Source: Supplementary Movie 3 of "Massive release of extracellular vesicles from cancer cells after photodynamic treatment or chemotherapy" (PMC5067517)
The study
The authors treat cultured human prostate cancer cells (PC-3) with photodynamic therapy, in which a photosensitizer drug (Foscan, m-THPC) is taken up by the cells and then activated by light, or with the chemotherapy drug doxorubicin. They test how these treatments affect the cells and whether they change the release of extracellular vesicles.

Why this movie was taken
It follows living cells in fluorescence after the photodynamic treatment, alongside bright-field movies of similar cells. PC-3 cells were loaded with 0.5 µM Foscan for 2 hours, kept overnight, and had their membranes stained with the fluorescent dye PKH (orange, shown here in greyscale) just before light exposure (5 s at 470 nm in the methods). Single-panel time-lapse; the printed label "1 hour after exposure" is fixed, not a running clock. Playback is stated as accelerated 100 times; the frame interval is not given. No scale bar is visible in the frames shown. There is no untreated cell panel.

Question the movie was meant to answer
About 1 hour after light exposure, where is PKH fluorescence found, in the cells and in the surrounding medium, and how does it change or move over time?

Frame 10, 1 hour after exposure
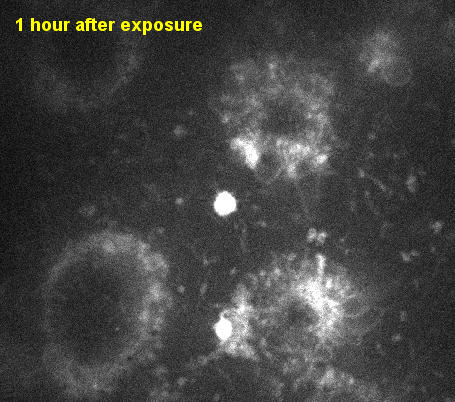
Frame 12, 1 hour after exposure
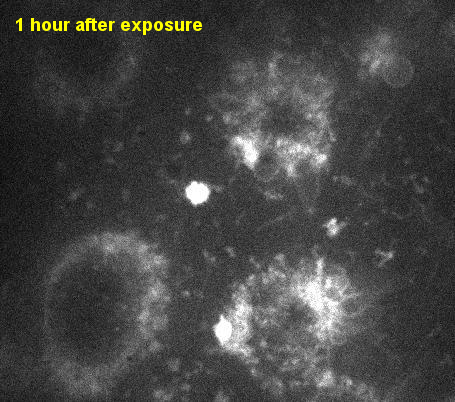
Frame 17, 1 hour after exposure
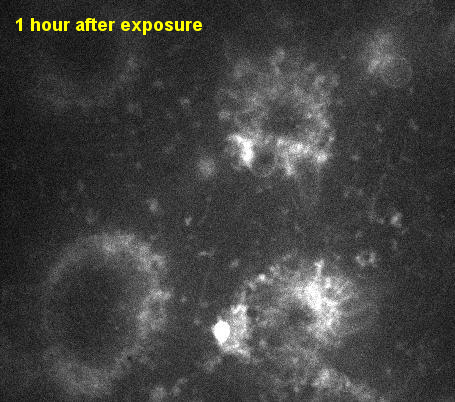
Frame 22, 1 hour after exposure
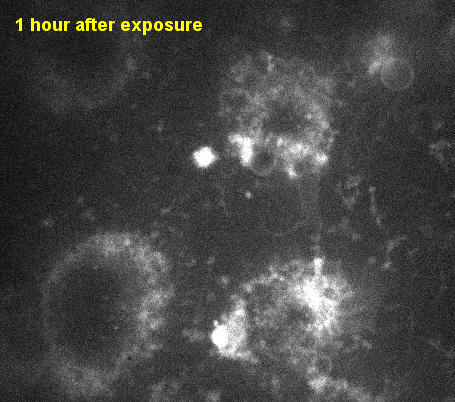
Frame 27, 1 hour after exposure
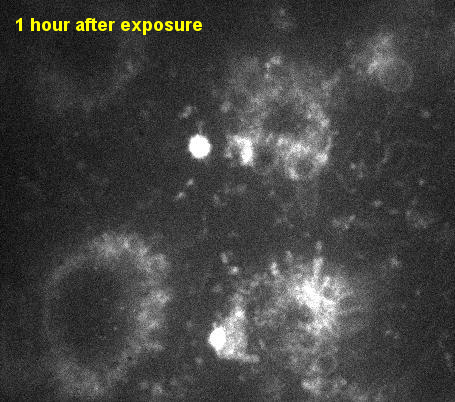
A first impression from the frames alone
Large thin-walled loops disappear and a fan of radial PKH-labelled streaks is left in their place. Seen: two dim-walled loops are clear to about frame 10, shrink or fade by frame 17, and fine radial streaks then persist to the end. No free sphere appears. Known: blebs retract when a contractile actin cortex reassembles. Inference: the bleb membrane may be reeled in and left as folds or attachments, which would mean some cortical contraction survives an hour after photodynamic damage. Alternatively, the focal plane may have moved from the blebs down to basal retraction fibres. The streaks are more than expected from simple bleb loss.

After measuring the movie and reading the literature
Leftover streaks are mainly blebs' own side walls
Two balloon-like bulges on one light-damaged cancer cell lose their rounded ends in the image, but two of the three wall lines that look like leftover streaks can be followed back to the bulges' own sides from the first frames.

The tests that would settle the cause, a z-stack, an actin marker and a contraction inhibitor, do not exist for this movie, and there is no untreated control. What follows concerns one edge of one cell.

About an hour after photodynamic treatment this cell carries two thin-walled bulges. The first reader saw them vanish by frame 17 and thought streaks were left in their place, perhaps folds of reeled-in membrane.

The bulges and the loss of their rounded tips are real. The lower tip retreats by about 27 pixels, of which 8 are movement of the cell body. About 19 pixels, near 5 µm, is shortening in the image. The tip fit also finds scattered steps away from the bulge, so only the steady trend counts.

The streaks are mainly not new. Two of the three bulge walls were followed through 12 of 12 windows, above background throughout at the nearer two distances from the cell. A longer radial line beyond the bulges, perhaps a retraction fibre, is already present in frames 1-8, and counts of radial lines do not rise clearly. Against this reading, the third wall, on the outer side of the lower bulge, fades to noise after about frame 28, and the shared wall also fades farther out. That bulge may have collapsed.

Why the tips fade is open. The hollow cell's sharpness is nearly constant and there is no splice or net bleaching. Yet the shared wall broadens and then sharpens, and a ring elsewhere sharpens and widens. Of five loops in view, a third, on the upper cell, seems by eye to lose its tip while keeping its walls and then close again; the other two stay round. True retraction and tilt out of the plane are about equally likely. Surviving contraction cannot be inferred.

The paper marks these bulges as membrane blebbing in Supplementary Fig. 3, where blebs at the same edge are separated by bright straight walls. Those frames look later than the movie's end, but I matched them by eye. In what I read the paper does not discuss shortening or streaks. Its other movies that I opened cannot test it.

Bleb retraction within one to two minutes, and wrinkling in a model, are described in PMC4632591. What remains is one bleb shortening in one plane after photodynamic treatment, an ordinary event of untested cause.

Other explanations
1) Partial bleb retraction, the streaks still being walls: about 45% as main cause of tip loss (compatible with the best explanation). For: steady retreat, 19 px beyond drift. Against: one loop, tip fit moderately specific, no z.
2) Local height or focus change: about 45% as main cause of tip loss. For: shared wall width 3.9, 6.7, 4.9 px; ring at top right sharpens (5.1 to 8.9) and widens (radius 12 to 16 px); a pointed bleb loses and regains its tip (by eye). Against: hollow cell sharpness nearly flat; the ring may really swell.
3) Retraction fibres newly exposed at the basal plane: about 15% for the wall streaks; likely (60%) for the long outer line, which pre-exists. Fibre contrasts change in both directions (6.9 to 3.6, 3.7 to 1.5, 1.5 to 2.8, 1.3 to 2.2), so no uniform move to that plane.
4) New folds or tethers from a reeled-in bleb (the reader's idea): about 10%. Against: followed walls, no clear gain in streaks. Not excluded for the outer wall region after frame 28.
5) Bleb pinched off: under 5%; none seen leaving.
6) Splice, bleaching or display change: under 3%.

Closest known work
PMC4632591 (opened, passages) is nearest for mechanism: blebs expand in about 10-30 s and retract over about 1-2 min as a new cortex contracts, with wrinkling in the model. Differs: a model with a muscle stem cell image, no photodynamic damage. PMC5067517 (opened): same recording and cell edge, blebs marked; no shortening or streaks described. Left as new: only that one bleb shortens in-plane about an hour after photodynamic treatment, cause untested. Abstracts only: PMC7817837 (cortex reassembly in retracting blebs), PMC10329692 (recovery from blebbing after ethanol), PMC10753850 (blebs and vesicles). Five searches returned no photodynamic study tracking bleb retraction by membrane dye; this is not proof of absence.

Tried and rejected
Global drift, bleaching, splices and global defocus. Steepest-gradient tip position, limited by its 20 px bound, replaced by a step fit whose off-loop control also finds scattered steps. Gaussian wall fits collapsed onto one wall in early windows, so not used for the lower wall. Windowed wall contrast had two contaminated background values (9.5, 6.5), so repeated with five-frame medians. Fibre contrast as basal focus gauge: mixed directions. Supplementary Fig. 3 matched by eye only. Needed but impossible here: z-stack, actin marker, inhibitor, untreated cells.

